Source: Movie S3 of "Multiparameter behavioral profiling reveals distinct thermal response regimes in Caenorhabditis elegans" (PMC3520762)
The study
The authors heat single, freely crawling C. elegans with a brief infrared laser pulse, film them, and measure several aspects of the behaviour that follows. They compare the reference strain N2 with 47 other strains, mostly with nervous system defects, at several pulse strengths.

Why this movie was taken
It is an example of one animal of the transgenic strain akIs11 [Pnmr-1::ICE], which expresses human caspase from the nmr-1 promoter to kill the locomotory command interneurons and three additional pairs of neurons. The pulse raises temperature by 9.1°C, the strongest used, from a baseline of about 20°C. It lasts 0.5 s and heats the whole worm. Single panel, stereomicroscope view without fluorescent markers: a dark worm on a pale agar plate spread with bacteria. In this assay worms are filmed for 15 s at 14 or 28 Hz; 211 frames fits 14 Hz. No clock, scale bar or pulse marker is visible in the two frames seen, and the moment of the pulse is not stated.

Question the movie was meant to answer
How do the worm's posture and movement change, if at all, after the heat pulse in an animal lacking these neurons?

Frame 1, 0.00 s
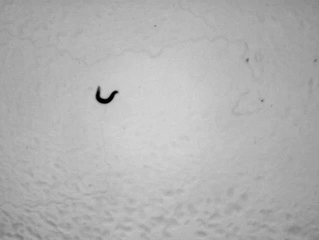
The system is the locomotor circuit of a single C. elegans. Body-wall muscles on the dorsal and ventral sides contract in alternation, driven by excitatory motor neurons, with GABAergic neurons relaxing the opposite side, so bends travel along the body. From other work, B-type motor neurons drive forward crawling and A-type drive backward crawling. Command interneurons bias this choice, with AVB and PVC favouring forward and AVA, AVD and AVE backward. Thermosensory and nociceptive neurons in the head and tail feed into this layer, and a wild-type worm typically meets noxious heat by reversing, often then turning and speeding away.

In this animal, caspase expressed from the nmr-1 promoter is meant to have killed the command interneurons and three other pairs. Published lists for this promoter name AVA, AVD, AVE, PVC, RIM and AVG but not AVB (PMC3618225), so one forward-promoting pair may survive. Whole-body heating therefore asks what escape remains when sensory and motor neurons lose most of their usual link.

At present the worm holds one deep bend in its front half, nearly a U, with an opposite bend near the tail, so muscle on opposite sides is contracting regionally. The paler, gut-poor end is very probably the head: the head is also the paler end in the paper's two wild-type movies. A single frame cannot show whether the bend is travelling or held, nor whether the pulse has come.

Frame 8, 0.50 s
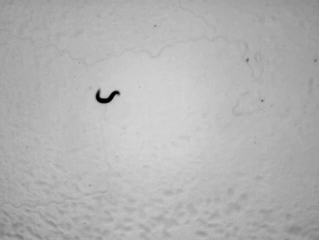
The worm starts to back up. It is nearly still for the first 0.3 s, then within about 0.15 s its body begins sliding tail first at close to 0.3 body length per second. The tail advances and curls further into its bend, while the pale head is drawn in along the arm of the U. The U stays almost fixed on the agar and so moves headward along the body, as expected when A-type motor neurons pass a wave from tail to head and the agar gives enough grip.

The onset is abrupt. In the paper's two wild-type movies the animals are crawling forward as filming starts and reverse at the same moment, about 0.3 s in, after both the weakest and the strongest pulse. If all three recordings are aligned to the pulse in the same way, this backing is probably the heat response, with hardly any baseline before it.

If the ablation worked, heat can thus start a reversal without AVA, AVD and AVE. This fits other work, in which worms lacking those three classes still reverse about as often as intact ones (reviewed in PMC3788333). The path by which heat reaches the motor neurons here is not visible, and a spontaneous reversal cannot be excluded.

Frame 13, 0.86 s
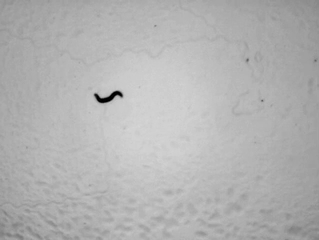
The worm keeps backing, tail first, at about a quarter of a body length per second, its fastest phase so far. Its tail follows the curve already begun and gains roughly a tenth of a body length, as the two bends shift headward along the body by nearly a tenth while staying almost fixed on the agar. The tail-to-head wave is therefore propulsive and grips well, presumably through A-type motor neurons.

Toward the end the head leaves the arm of the U and swings outside the path the body had occupied, and the front bend starts to open, probably as muscle on its inner side relaxes. The slide has by then slowed to under 0.2 body length per second. A head swinging freely as a backward wave runs out at the front is normal, although head motor neurons could also be bending it independently.

The contrast with the wild-type animal given the same pulse is one of vigour: by this time that animal backs at about 0.9 body length per second, about three times as fast as this worm's peak, whereas the wild-type given the weakest pulse backs at about 0.3.

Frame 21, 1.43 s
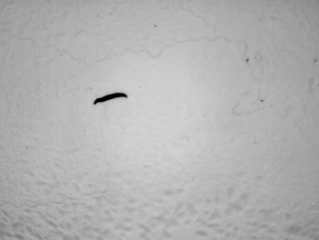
The reversal dies out. The worm slides backward for about another 0.2-0.3 s, slows to a stop by about 1.2 s, and loses most of its undulation, so that mean bending along the body falls to roughly a third. The tail bend, and the weaker rear part of the front bend, fade largely where they are instead of travelling on to the head, and the tail starts no new bend behind them. Because body length hardly changes, muscle is probably losing the dorsal-ventral difference in tension that holds the bends, not shortening the whole animal.

The tail gains about an eighth of a body length, much of it by unbending. The head meanwhile sweeps sideways by about a quarter of a body length into a bend of the opposite sign, which looks like active head bending and not the end of a body wave.

The backing has lasted about 0.9 s and covered about a fifth of a body length. Wild-type animals in the companion movies back for several seconds, so what fails here is upkeep of the reversal: A-type motor neurons may fire once and then lack the sustained drive that AVA normally gives. Heat acting directly on muscle or motor neurons could also flatten the bends.

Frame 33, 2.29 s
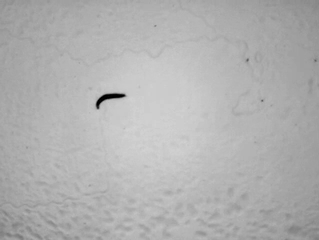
The worm switches from backing to a brief, weak forward creep, led by its head. The head bends sharply toward one side and then edges along the new curve, while the tail straightens and is drawn in by about a twentieth of a body length. Most of the bending comes in the first third of a second; the creep peaks at under 0.1 body length per second and fades. Body length along the curve is nearly unchanged, so muscle on the inside of the bend is probably contracting locally as the opposite side relaxes.

The head bend stays at about the same place, an eighth to a sixth of the way back, and a shallower bend of the same sign grows in the front half of the trunk. Head motor neurons are therefore bending the head strongly, but their bend is not relayed backward as a clear wave. In other work, worms stripped of all command input show this: the head oscillates, but its bends do not propagate along the body (PMC5780044).

The wild-type animals in the companion movies are still backing fast at this time. A pause or weak forward movement so soon is compatible with the ablation, although a single animal cannot prove it.

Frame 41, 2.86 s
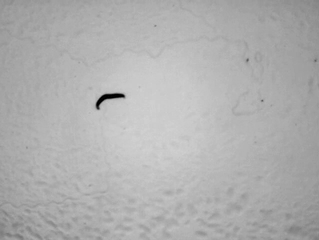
The worm has nearly stopped travelling while both ends of its body flex. The head hooks slightly further inward, and the tail begins to turn toward the same side at about the same time. The main bend and most of the trunk stay almost in place, and neither end moves more than a few percent of a body length. Muscle near both ends is therefore probably contracting on the same side, while the trunk produces no clear travelling wave.

The forward creep of the last interval has not continued. Head motor neurons could produce the hook independently of trunk motor neurons, but near-simultaneous bending at the tail does not fit one wave passed from the head. Forward and backward motor circuits are probably both active and neither wins: in other work, loss of command input leaves this kind of stall, with motor activity present but antagonistic (PMC5780044). A heat-induced pause is the main alternative, since some intact worms also stop after a strong pulse (PMC5189946).

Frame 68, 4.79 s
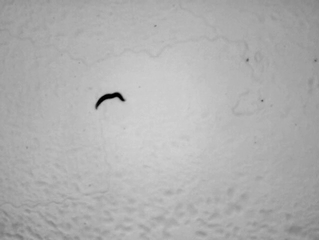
The worm makes a new bend at its tail without crawling anywhere. The head unhooks and nearly straightens within about 0.6 s, curving only slightly again at the close. Meanwhile the tail curls toward the inside of the arc. That bend deepens over about 1.5 s and its crest shifts headward by about a tenth of a body length, and then the very tip swings the opposite way. A shallow counter-bend forms in the mid-body, while neither end gains lasting ground.

Muscle near the tail is therefore probably alternating between sides, with the bend passed a short way toward the head. This is the start of a backward wave, and A-type motor neurons are its likeliest source: in other work they generate rhythmic backward bends on their own after the command interneurons are removed (PMC5780044).

The rhythm does not become propulsion. The body drifts backward at only about 0.02 body length per second, which is compatible with lost command input. With the head nearly straight, no clear head-led wave is opposing it, so the bend itself may be too weak or confined to grip.

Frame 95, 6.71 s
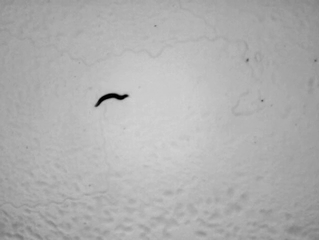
The worm sends a slow wave from its tail toward its head. The tail-tip swing seen last grows into a full opposite bend within about 0.9 s, while the crest ahead of it moves headward by about a fifth of a body length and broadens into the trunk, absorbing the mid-body counter-bend. The tail tip then begins to curve back again. Muscle there is alternating sides, and each bend is passed forward along the body, as in backward crawling, probably by A-type motor neurons.

Propulsion is very weak. The crest travels at about 0.1 body length per second relative to the body, but the body backs at only about 0.03, so most of the wave slips over the agar; the tail's outward reach is largely unbending. The head contributes little beyond a slight flick at its tip.

A wave started at the tail suggests that backward rhythm can restart without command interneurons, if the ablation worked. It is far slower than the heat-evoked backing of the wild-type animals in the companion movies, which complete a cycle in roughly a second or two. The weakness could reflect missing AVA drive or a lasting effect of heating.

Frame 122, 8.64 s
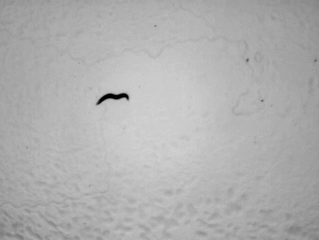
The worm's tail-led wave advances by another half-cycle, but it yields almost no crawling. The tail swings gradually from its previous bend into a hook toward the opposite side over about 1.5 s. The bend ahead of it shifts headward by roughly a sixth of a body length, and the next crest moves the same way by slightly more. Muscle is therefore still alternating sides at the tail and relaying each bend toward the head, which supports the backward wave seen at 6.71 s.

In efficient crawling, bends stay nearly fixed on the agar while the body slides through them. Here the bends move headward over the agar while the body backs by only about 0.03 body length per second, so the wave is probably too shallow or poorly coordinated to grip. The head tip flexes inward for a time, then straightens, probably through its own motor neurons.

Local backward rhythm thus persists without effective propulsion. A lasting heat effect or the ablation alone could explain that.

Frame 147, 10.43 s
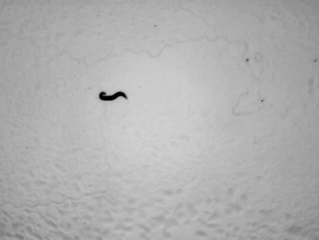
The worm bends from both ends at once, and the two bends meet in the trunk instead of producing crawling. The head flexes at its tip first, then over about 1.5 s the bend deepens and spreads inward until the head hooks right back beside the body. Meanwhile the crest near the tail shifts headward by roughly a seventh of a body length, continuing the backward wave. The trunk bend between them flattens, probably because muscle there loses its dorsal-ventral tension difference, and the tail gains no ground.

A head-led bend spreading rearward is now colliding with a tail-led wave spreading forward. Head and tail motor circuits are probably acting independently, with B-type and A-type activity unreconciled when command input is missing. In other work, worms without command interneurons adopt such kinked, stalled postures because forward- and backward-driving motor neurons compete (PMC5780044).

The deep head hook may also be the start of a turn, the usual second step of a heat escape. One of the wild-type animals in the companion movies turns at about 5-7 s, after a long reversal. A heat contribution to this late bend cannot be separated from spontaneous turning.

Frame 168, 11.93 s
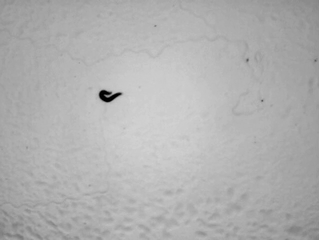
The worm folds into a tight, omega-like turn, as the bend started at the head spreads into the trunk. Over the first 0.7 s the hook closes against the body and the trunk deepens into a V, while the tail is drawn in by about a sixth of a body length, its first clear forward slide since the brief creep near 2 s. It then stalls for about half a second. After that the hook loosens into a broader U, and the head tip re-emerges alongside the trunk, beginning a slight opposite bend. The outer curve stays nearly fixed on the agar.

Muscle along the inner side is probably contracting progressively farther from the head, while the old tail bend flattens. The head-led wave has thus won over the tail-led one it met at 10.43 s, and with it forward movement returns. Deep turning therefore probably does not require the ablated neurons. The posture resembles the omega turn of the wild-type animal given the weakest pulse, which comes at about 5-7 s after a long reversal. Here it follows a long stall, so it may be a delayed part of the escape or a spontaneous turn.

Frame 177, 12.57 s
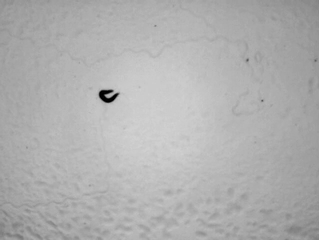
The worm starts to slide slowly out of its tight turn, led by its head. The head swings outward from the trunk and gains about 7% of a body length, while the tail is drawn in by slightly more along the arm it already occupied. The outer side of the turn behind the head stays almost fixed on the agar, so the body seems to be moving through its own bend, at about 0.1 body length per second, with the agar giving enough grip for modest propulsion. The movement is gradual throughout.

Muscle behind the head tip is probably relaxing on the inner side as the opposite side takes over, while inner-side contraction continues in the trunk. The turn is therefore resolving into forward crawling. Head and B-type motor neurons could drive this exit with most command input gone, perhaps with help from AVB if it was spared. An exit this slow, more than 12 s into the recording, is not a rapid escape.

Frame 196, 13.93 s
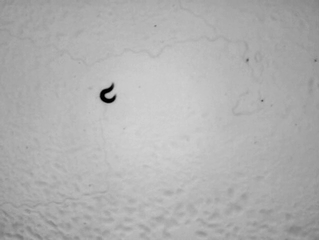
The worm keeps working out of its turn by slow forward crawling, led by its head, after a short halt. The head tip first curls slightly back inward for about 0.4 s and the body barely slides until about 13.3 s, so the exit was briefly interrupted. The head then swings outward over the last 0.7 s, gaining roughly a fifth of a body length, partly by unbending, and leaves the body in an S.

Muscle near the head is probably switching sides, while inner-side contraction spreads rearward and curves the formerly straight tail arm. The thin tail tip is drawn in by about a tenth of a body length, as the outer curve stays nearly fixed on the agar. A bend passed rearward with the tail following is a true forward wave, and by the end the body slides at about 0.15-0.2 body length per second.

If the ablation worked, head and B-type motor neurons, with AVB if it survives, probably suffice for a head swing and a propulsive wave. Whether earlier heating shapes this recovery remains unresolved.

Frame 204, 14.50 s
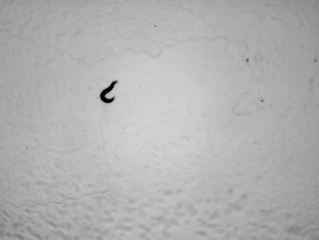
The worm continues its forward crawl and starts another half-cycle of its body wave. The head, which had swung outward, first extends along that course, then over the last 0.2-0.3 s bends back toward the side of the deep trunk bend. The outward bend is now just behind it, and the arm leading out of the turn has straightened. Muscle at the head is therefore probably switching sides again while the earlier bend passes rearward.

The head gains roughly a tenth of a body length, and the thin tail is drawn in by slightly less. The outer curve of the trunk barely moves on the agar, so the body is sliding through its own bend, at about 0.17 body length per second, rather than just unbending. Head swings coupled to tail following confirm a forward wave, and no tail-led wave now opposes it.

If the ablation worked, head and B-type motor neurons, perhaps with AVB, can sustain this coordination. The head switches sides after about 0.7-0.8 s, whereas the tail-led half-cycles of the stall took nearly 2 s, so the forward rhythm is the faster one; one swing cannot link that to heat.

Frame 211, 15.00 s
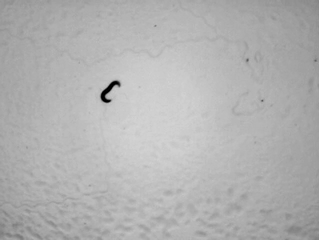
The worm crawls forward faster as its head bend deepens into a hook and the body follows. The head curls steadily toward the side of the old turn, advancing around the new curve by about a tenth to a seventh of a body length. The tail is drawn in by roughly an eighth, while the outer curve of the trunk stays nearly fixed on the agar. Muscle on the inner side of the head is therefore probably still contracting, and a shallow opposite bend now separates it from the older turn.

The body slides at about 0.2 body length per second, its best forward speed in the movie and within the range of the wild-type animals in the companion movies once they crawl forward again. This wave is probably driven by head and B-type motor neurons, with AVB if it was spared.

By the end, the animal has backed briefly, stalled for most of the recording, folded deeply and resumed forward crawling, but never made a fast, sustained escape. Its bending machinery clearly works, so command input may mainly be needed to choose one direction and hold it with vigour. One animal cannot separate the effect of the ablation from that of heat.

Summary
Body-wall muscle on the dorsal and ventral sides contracts in alternation, and motor neurons pass the bends along the body. Command interneurons normally set direction and vigour, and here most are presumably killed; AVB, not listed among nmr-1 promoter cells (PMC3618225), may survive.

The pale end at 0.00 s is the head, as in the paper's wild-type movies. The worm was nearly still, then abruptly backed from about 0.3 to 1.2 s at up to 0.3 body length per second, covering only a fifth of a body length, before its bends faded (1.43 s). The head bent and crept forward briefly (2.29 s), then travel nearly stopped. From about 3 to 8.6 s, bends arose at the tail and moved headward with little propulsion, probably through A-type motor neurons. By 10.43 s a head bend met this wave, and the worm folded into an omega-like turn, tightest near 11 s. It slid out (12.57 s) and crawled forward at about 0.2 body length per second by 15.00 s, through head and B-type motor neurons. It ended close to where it started.

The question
The movie answers this in part. Posture and movement do change: a short reversal flattens into a near-straight body, a stall of about 9 s carries weak tail-led waves, and a deep turn leads to forward crawling. The worm can back, bend both ways, turn deeply and crawl.

The pulse is unmarked, but both wild-type animals reverse from forward crawling at about 0.3 s, the moment this worm starts to back. If the recordings are aligned alike, its reversal is probably the heat response. The wild-type worm given the same pulse backs at up to 0.9 body length per second until about 12.5 s, covering over three body lengths; the one given 0.4°C backs at about 0.3 until 5 s, then turns and goes forward. Thus a response probably starts on time in this worm but is weak and not sustained. No unheated animal of this strain is shown, and one worm cannot establish the cause.

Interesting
1. Backing, a deep turn and forward crawling occur in the wild-type order, but a long stall separates the first from the second. Surviving circuits may keep the sequence and lose its timing, or the turn may be spontaneous. Confidence is moderate that the reversal is heat-evoked and low for the turn. Test with marked pulses, sham controls and confirmation of which neurons died.

2. From about 3 to 8.6 s, tail-led bends travel at about 0.1 body length per second while the body backs at about 0.03, and near 10 s they meet a head-led bend. This resembles worms without command interneurons, in which A-type motor neurons still oscillate and forward and backward drives compete (PMC5780044). Direction and slipping are clear; the neuronal source is inferred. Image calcium in A- and B-type neurons, and silence each class.

3. The reversal ends by bends fading in place by 1.43 s, with no new bend started at the tail. A-type neurons may need AVA to keep firing, or heat may alter muscle or GABAergic balance. Confidence in either is low. Drive A-type neurons optically in this strain, with and without heat, and see whether backing then lasts.

